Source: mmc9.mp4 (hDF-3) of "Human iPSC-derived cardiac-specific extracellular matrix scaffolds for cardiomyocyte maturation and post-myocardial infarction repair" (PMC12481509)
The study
The authors grow fibroblast sheets on micro-grooved PDMS, remove the cells to leave aligned extracellular matrix (ECM), and culture human iPSC-derived cardiomyocytes (line DF19-9-11T) on it. They compare ECM from iPSC-derived cardiac fibroblasts, primary adult cardiac fibroblasts and human dermal fibroblasts (hDF), with collagen-I-coated cover glass as a further comparison.

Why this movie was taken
It belongs to a set of videos of cardiomyocytes filmed after 7 days on each substrate, for image-correlation analysis of motion, in-plane strain and beating rate. By its label, this is the third hDF-ECM (non-cardiac) video. It is a single grey, transmitted-light-like view; no fluorescent marker is described for these videos. The paper gives about 400 images and a 704 × 532 µm field for analysed videos, but this file has a different aspect ratio, so its scale is unsure. Frame interval and real duration are not stated, and many frames are repeats. The first frame is darker than the last; the reason is not stated.

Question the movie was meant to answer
Do the cardiomyocytes on hDF-ECM contract, and if so how often, how strongly, in which direction and how uniformly across the field?

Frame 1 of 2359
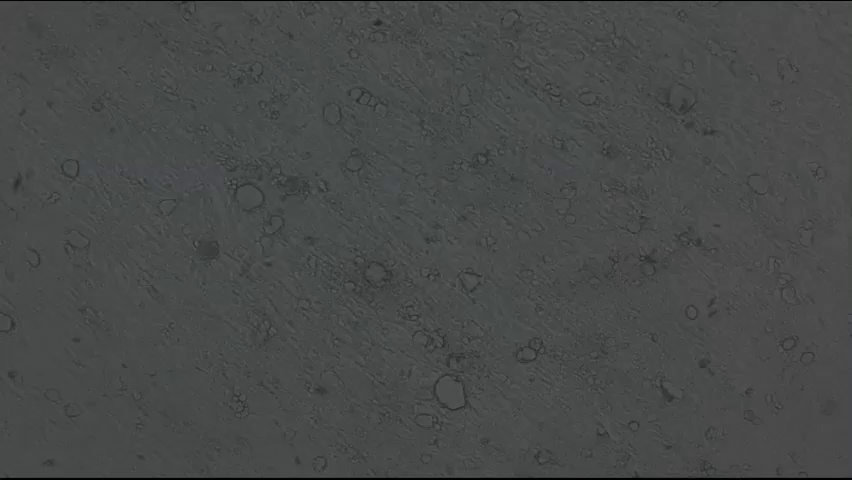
Human iPSC-derived cardiomyocytes have spent seven days on a decellularised matrix laid down by aligned dermal fibroblasts. Such cells usually beat without external pacing: a spontaneous action potential opens L-type calcium channels, calcium released from the sarcoplasmic reticulum binds troponin, and the sarcomeres shorten. Where gap junctions link neighbours, the impulse spreads and they contract together; integrins transmit the pull to the matrix, whose fibres can orient the cells and so the axis of shortening. The movie asks whether a non-cardiac matrix supports this, and how often, how strongly, in which direction and how evenly the cells beat.

The cells appear to form a nearly continuous layer, with fine, elongated texture running along a shared oblique axis over much of the field. That fits guidance by the aligned matrix, although without labels cell edges, myofibril bundles and underlying fibres cannot be told apart. Many smooth, round outlines, single or clustered, interrupt the layer; they could be vacuoles, blebs, rounded cells or small gaps. The scattered dark clumps are probably dead cells or debris left from seeding, so the layer is not uniform. One still image cannot show whether the cells are relaxed or contracted, or beating at all; displacement of this texture in later frames will have to show that.

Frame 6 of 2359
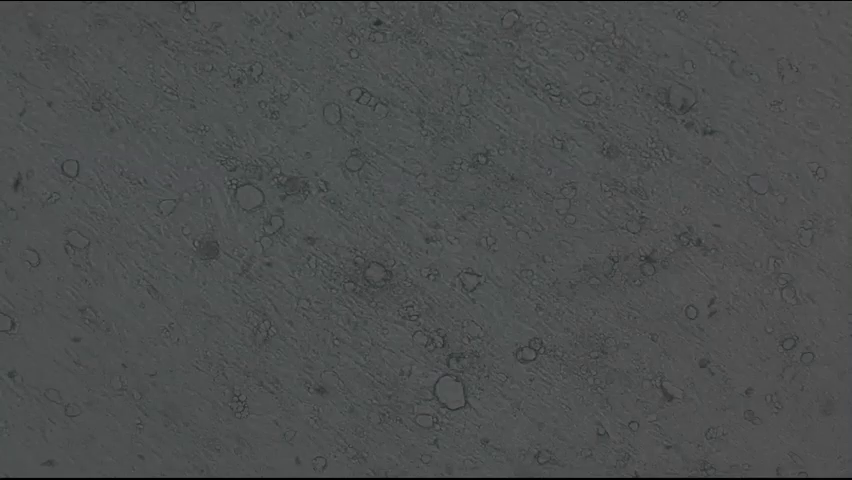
The cardiomyocyte layer shows no resolvable contraction over these five frames. The large round gap-like outlines, the clustered vesicle-like bodies and the dark clumps keep their shapes and their distances from one another, whereas a beat should pull neighbouring landmarks together or apart and then release them. The fine oblique texture between them looks crisper, but without displacement this is probably the video encoding settling rather than myofibrils shortening.

The cells may simply be between beats, with cytosolic calcium low and tropomyosin blocking most myosin binding. The interval is too short, with its real duration unknown and repeated frames likely, to distinguish that pause from a layer that does not beat or beats too weakly to see. The clearer texture does strengthen the earlier reading of a shared oblique alignment, and so the axis along which shortening would be expected if the cells fire.

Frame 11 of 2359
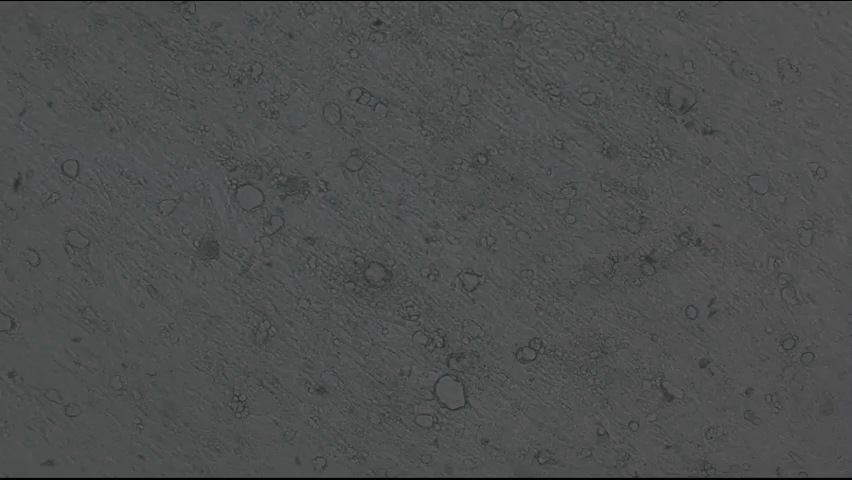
The cardiomyocyte layer still shows no resolvable contraction. The chained vesicle-like bodies, the large round outlines and the dark clumps keep their shapes and mutual spacing, both along the oblique axis where shortening would be expected and across it. The fine texture between them sharpens abruptly while these landmarks stay put, which points to image encoding, not to myofibrils shortening or cells changing shape.

This quiet stretch is consistent with cells resting between action potentials, when calcium pumps and exchangers keep cytosolic calcium low and few cross-bridges form. It fits equally well with a layer that beats too weakly to see, or not at all. With an unknown frame interval and probable repeated frames, it says nothing yet about beating rate or about how well the dermal-fibroblast matrix supports contraction.

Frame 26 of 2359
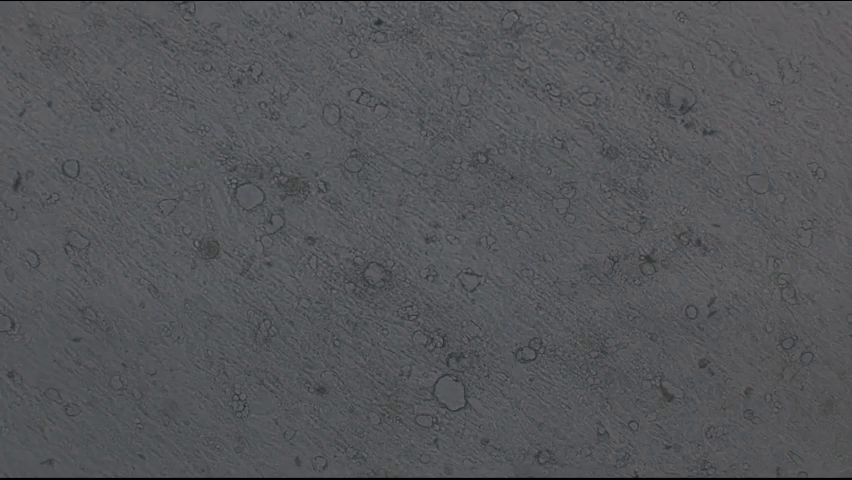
The cardiomyocytes contract for the first time. They stay at rest until about frame 21, and by about frame 25 the whole layer has shifted out of its resting shape. The shift is small, but neighbouring landmarks move in different directions: the large round outline and the curved one beside it go one way across the oblique axis, while the ring surrounded by granular material goes the other. A moving stage would carry them all together, so this is the sheet deforming under its own force. Calcium has presumably risen in most cells at once, freed binding sites on actin and let myosin shorten the sarcomeres.

The motion is largest in the aligned sheet between the granular body and the grape-like vesicle clusters, where it reaches about 5% of the large outline's width. The field also brightens in this interval; that is probably exposure or lamp adjustment, since brightness alone displaces nothing. The dermal-fibroblast matrix therefore does not prevent spontaneous beating, but one contraction gives no rate yet.

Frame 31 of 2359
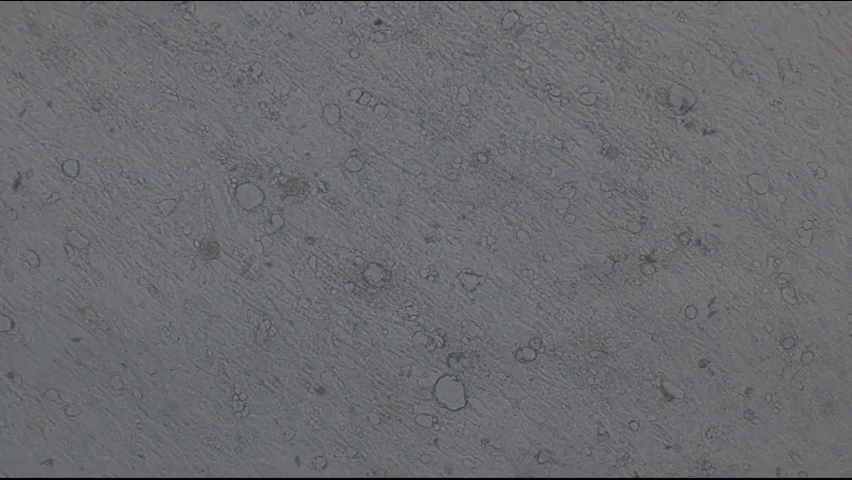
The cardiomyocyte layer is contracted and has just begun to give way. The landmarks are still displaced from their resting places, at somewhat less than the peak shift, and they keep the same pattern: the large round outline and the ring surrounded by granular material remain pulled in opposite senses across the oblique axis. Cross-bridges are probably still holding tension while calcium starts to return to the sarcoplasmic reticulum and leave through the exchanger.

So the shortening is quick and the return slower, as expected when calcium release is a burst and its removal depends on pumps. The field brightens again early in the interval, part of a longer rise that is more likely exposure or lamp adjustment than anything the cells did. The displacement goes down while brightness goes up, so the two are separate.

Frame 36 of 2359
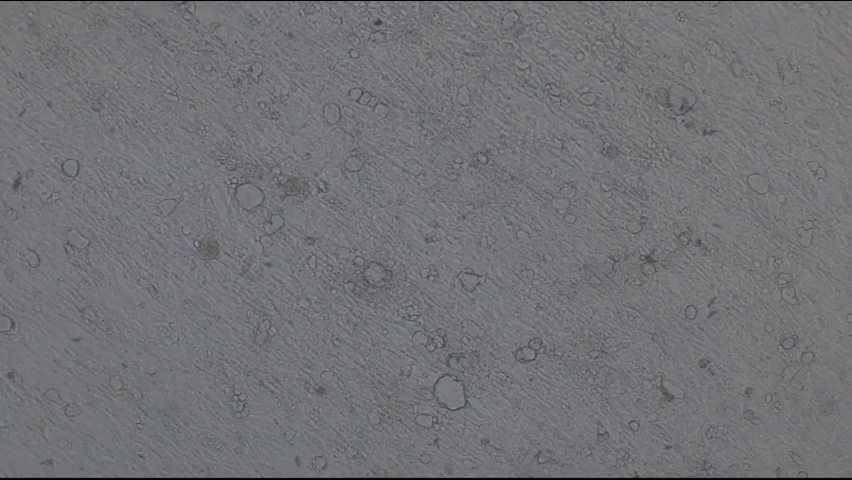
The cardiomyocytes are relaxing from their first contraction. The sheet remains displaced through the first part of the interval and then eases back, with roughly 60% of the peak shift left at its end. The large gap-like outline and its neighbours drift back along the paths they came by, so the motion looks elastic: as troponin gives up calcium and cross-bridges detach, the stretched matrix, passive cell elasticity and membrane attachments probably restore the resting shape.

The drift is gradual and small, well below the width of any outline, so it is easy to miss by eye. Small patches of tint that come and go over the outlines are more likely encoding. Brightness is nearly steady at first, and the slow recoil continues regardless.

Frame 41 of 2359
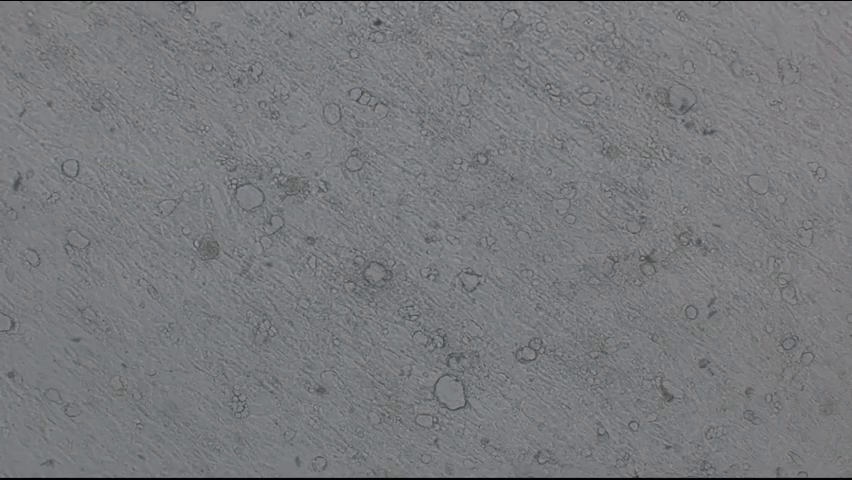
The cardiomyocyte layer completes its relaxation. The landmarks still carry part of their displacement as the interval opens, and by about frame 41 they are back where they were before the contraction. The slightly altered rim of the angular gap beside the large one fits this last recoil, although redrawn fine texture may add to it.

The whole excursion, from shortening to full return, has taken about 16 frames. The cells return to the same resting shape, so neither the sheet nor its attachment to the dermal-fibroblast matrix has yielded under the pull. Calcium is now presumably low and the sarcomeres are under little active tension. The field is slightly brighter again, but that rise does not follow the motion. A beating rate needs the next contraction.

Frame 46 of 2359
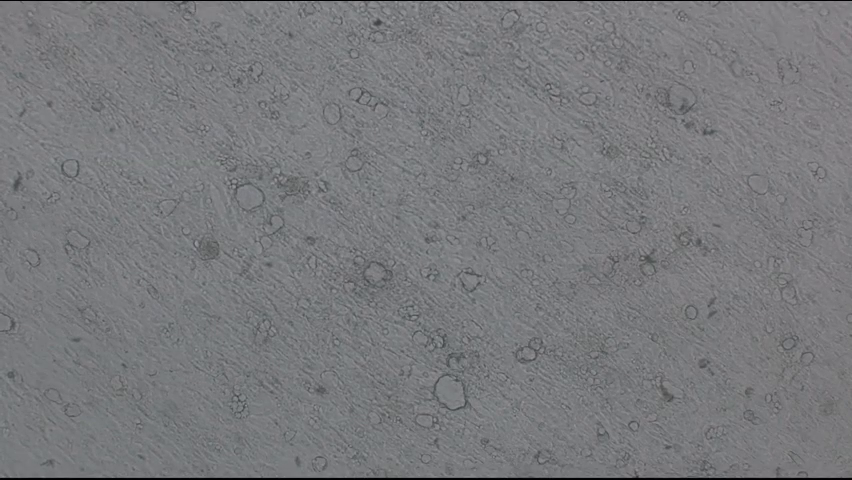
The cardiomyocyte layer is at rest after its first beat. The paired rings, the isolated ring, the star-shaped dark clump and the elongated dark body hold their positions and spacing, both along the oblique axis and across it. A faint tint that spreads beside a small vesicle cluster moves no outline, so it is more likely encoding than cell movement.

Since these cells have just contracted and relaxed, the stillness is best read as diastole: calcium has been cleared, tropomyosin again blocks most myosin binding, and the membrane is presumably drifting toward the next threshold. The rest carries no residual shift, so the previous relaxation was complete.

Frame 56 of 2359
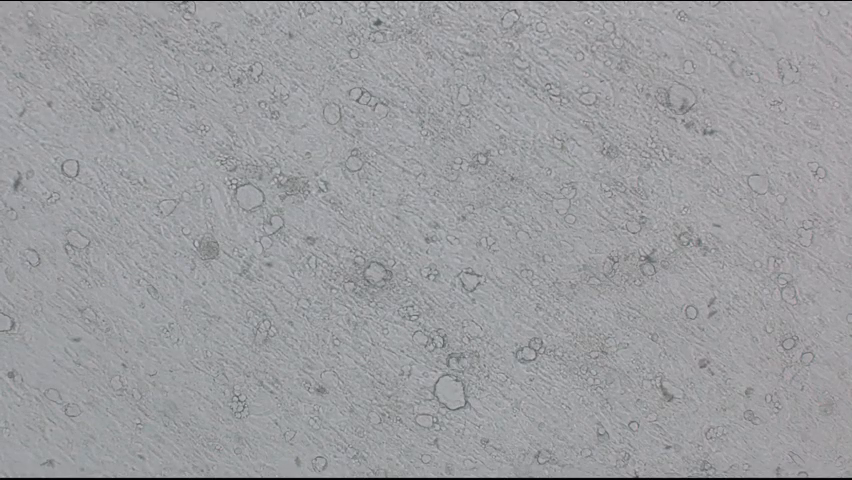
The cardiomyocyte layer stays at rest between beats. The isolated ring, the paired dark bodies beside it, the star-shaped clump and the stacked rounded outlines keep their shapes and spacing, both along the oblique axis and across it. The field brightens sharply at the start of the interval over these unmoved landmarks, which again separates exposure or lamp adjustment from contraction.

The cells are in diastole, with calcium presumably held in the sarcoplasmic reticulum and too few cross-bridges cycling to pull on their neighbours or the matrix. No patch of the field twitches on its own while the rest is quiet, which suggests that cells here wait for a shared impulse. The oblique texture persists at the new brightness, in keeping with shared alignment.

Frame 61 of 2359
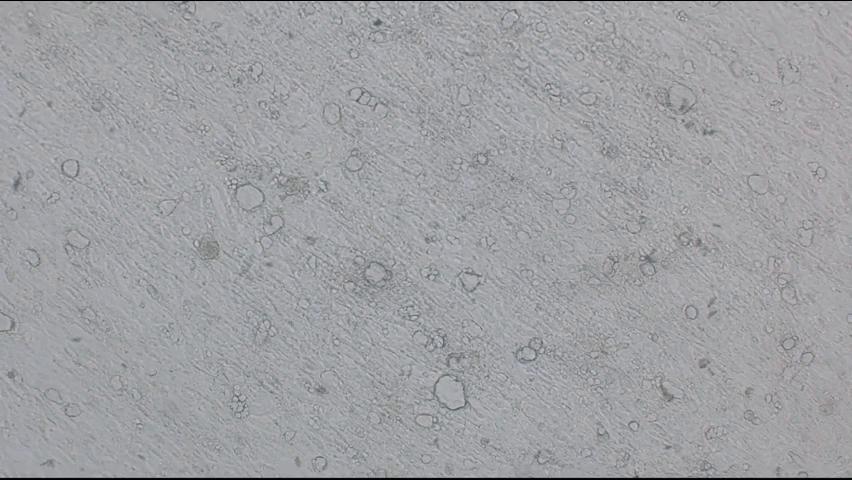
The cardiomyocyte layer remains in diastole. The isolated ring, the triangular and large round gap-like outlines and the granular dark body between them stay at their resting positions; these same landmarks moved against one another during the contraction, so the stillness is a real pause. The fine oblique texture is redrawn more crisply without being carried along, so this is probably encoding rather than myofibrils shortening.

The granular body, likely a rounded or dead cell or a small aggregate, was pulled along with the sheet during the beat and now rests with it, so it is attached to the cells or the matrix. The pause is already longer than the contraction was.

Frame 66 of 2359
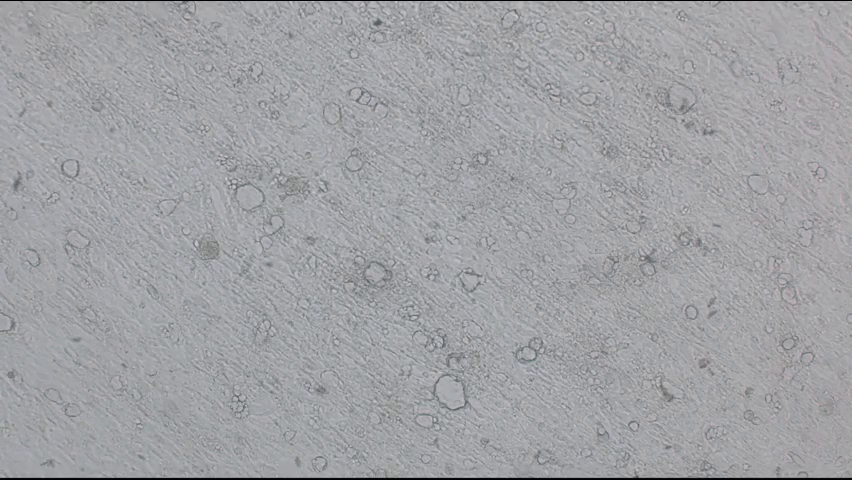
The cardiomyocyte layer is still at rest. The isolated ring, the triangular and large round gap-like outlines and the granular body stay at their resting positions, both along the oblique axis and across it. The fine texture between them is softer without being carried along, so encoding explains it better than myofibrils shortening or relaxing.

The cells are between beats, with too little cytosolic calcium to engage many cross-bridges. In spontaneously active cardiomyocytes this quiet mechanical phase is when inward currents slowly bring the membrane toward threshold, though nothing here reports voltage. With only one contraction so far, the rate is not yet known.

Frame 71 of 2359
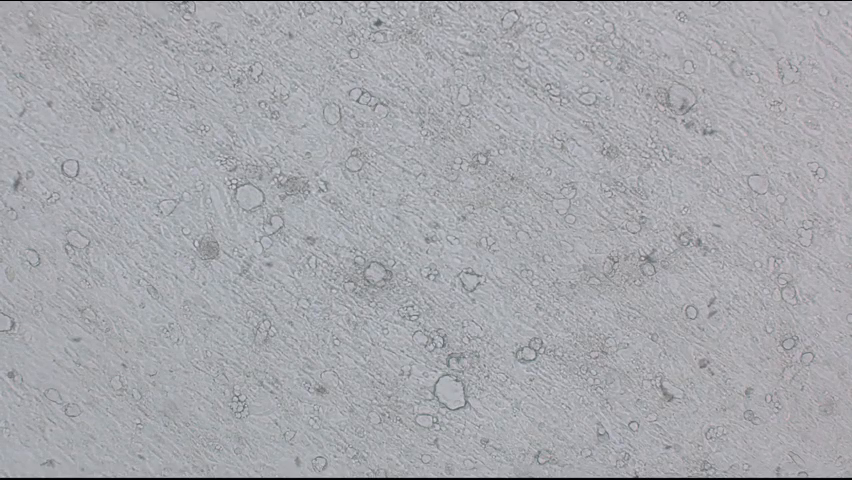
The cardiomyocyte layer remains at rest between beats. The star-shaped clump with its attached ring, the isolated ring with the paired dark bodies beside it and the stacked rounded outlines keep their positions, both along the oblique axis and across it. Small changes of brightness and texture pass over these unmoved landmarks, so they are more likely exposure and encoding than contraction.

The sarcomeres are relaxed and little active tension reaches the matrix through integrins. The pause since the layer regained its resting shape has now lasted about thirty frames, roughly twice the length of the contraction, so these cells spend more of their cycle relaxed than shortened.

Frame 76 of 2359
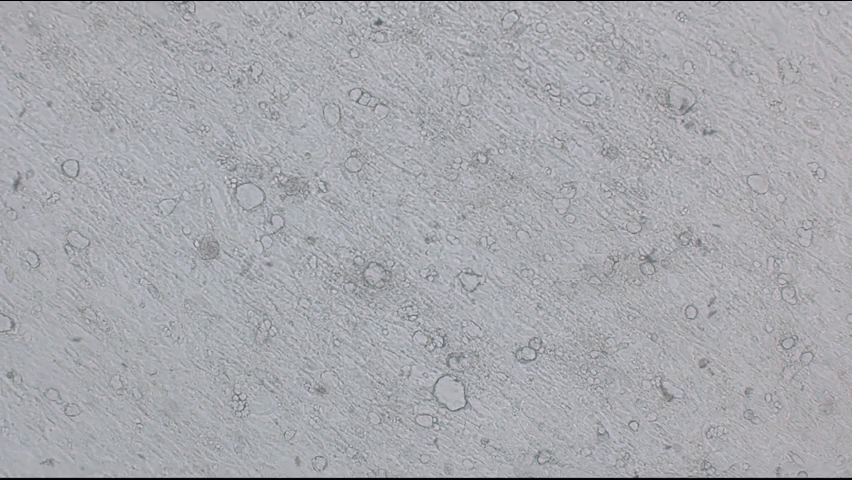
The cardiomyocytes reach the end of their first full rest and are starting, or about to start, a second contraction. The layer is still essentially at its resting shape at about frame 73. By the end of the interval the large round outline and the curved one next to it have slightly different rims, which probably marks the sheet beginning to pull. The granular body close by need not show it as clearly, since in the earlier contraction it moved only about half as far as the large outline.

If so, the second beat follows the first by about fifty frames, which would mean that the cells fire spontaneously and repeatedly. Brightness is about level, so the change is not exposure.

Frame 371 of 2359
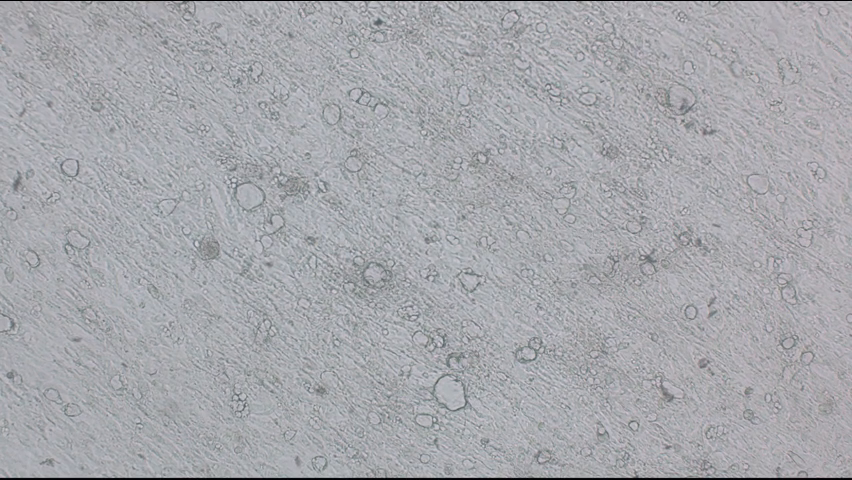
The cardiomyocytes beat steadily. Seven contractions occur in this stretch, beginning near frames 77, 121, 161, 209, 265, 313 and 361, or about one every 47 frames, and the last is still partly held as the interval ends. Each time the sheet jumps from rest to nearly its full shift within a few frames, holds briefly and relaxes over the next ten to twenty. The large round outline, the curved one, the triangular one and the granular body are displaced together with their surroundings and then return to their starting places.

The same places move in the same directions at every beat, so the pattern is set by how the cells are joined and anchored rather than by chance. Regular repeats without pacing point to automaticity, with calcium release and removal cycling each time. Complete return between beats means no contracture and no visible loss of attachment to the dermal-fibroblast matrix. The rate per minute cannot be given without the frame interval.

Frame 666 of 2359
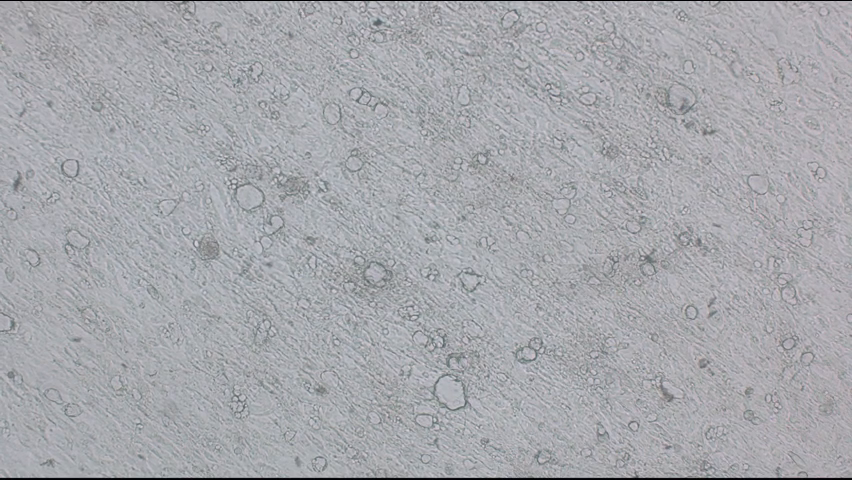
The cardiomyocytes keep beating, with six contractions beginning near frames 409, 461, 509, 557, 593 and 649; the layer is back at rest by the end. Their spacing varies from about 36 to 56 frames, though each has nearly the same strength, so the pacing is somewhat less even than the force.

Between beats the isolated ring, the triangular and large round outlines and the granular body return to the same resting places. That return is why single moments taken between beats look unchanged. Nearly equal strength after a shorter and a longer pause suggests that the sarcoplasmic reticulum refills enough within this range, or that release is limited elsewhere; motion alone cannot tell. Contraction occupies roughly a third of each cycle. The dermal-fibroblast matrix sustains repeated pulling without slackening.

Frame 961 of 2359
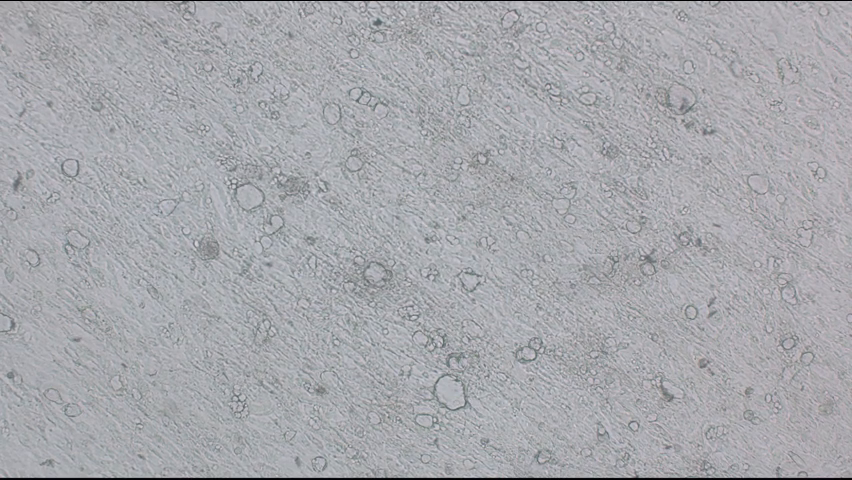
The cardiomyocytes contract six more times, beginning near frames 697, 745, 797, 845, 901 and 949, and the layer is almost fully relaxed as the interval ends. Most of the field takes part in every beat, including the region of the star-shaped clump and isolated ring as well as the one around the granular body. Nearly every patch moves in step with the field as a whole, so the cells act as one coupled sheet, probably through gap junctions, though a mechanical pull from neighbours would also synchronise motion.

The extent of motion is not uniform. Patches between the granular body and the vesicle clusters move most, and others scarcely shift, perhaps because neighbouring cells pull against one another or because some places hold fewer contractile cells. The resting layout is regained after each contraction, so attachment to the matrix holds.

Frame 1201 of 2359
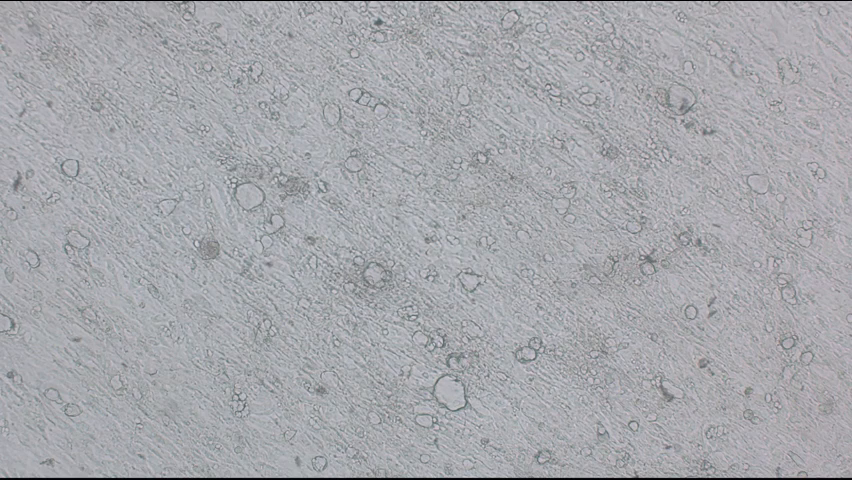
The cardiomyocytes contract five times, beginning near frames 997, 1049, 1097, 1145 and 1201, and the interval ends with the layer contracted. The granular body's slight displacement at the end is part of that beat. The large outline moves too, about twice as far, and the ring surrounded by granular material shifts the opposite way.

A few frames catch the shortening halfway, with the part of the field near the row of three joined rings already contracted while the part near the largest gap-like outline has barely begun. This suggests an impulse entering from that margin and crossing the sheet in a few frames, although a gradual screen refresh could imitate the order and voltage is not reported. Relaxation shows no such order. In other iPSC-cardiomyocyte sheets, electrical excitation spreads in one direction while the start of contraction and of relaxation need not follow it (PMC7511828).

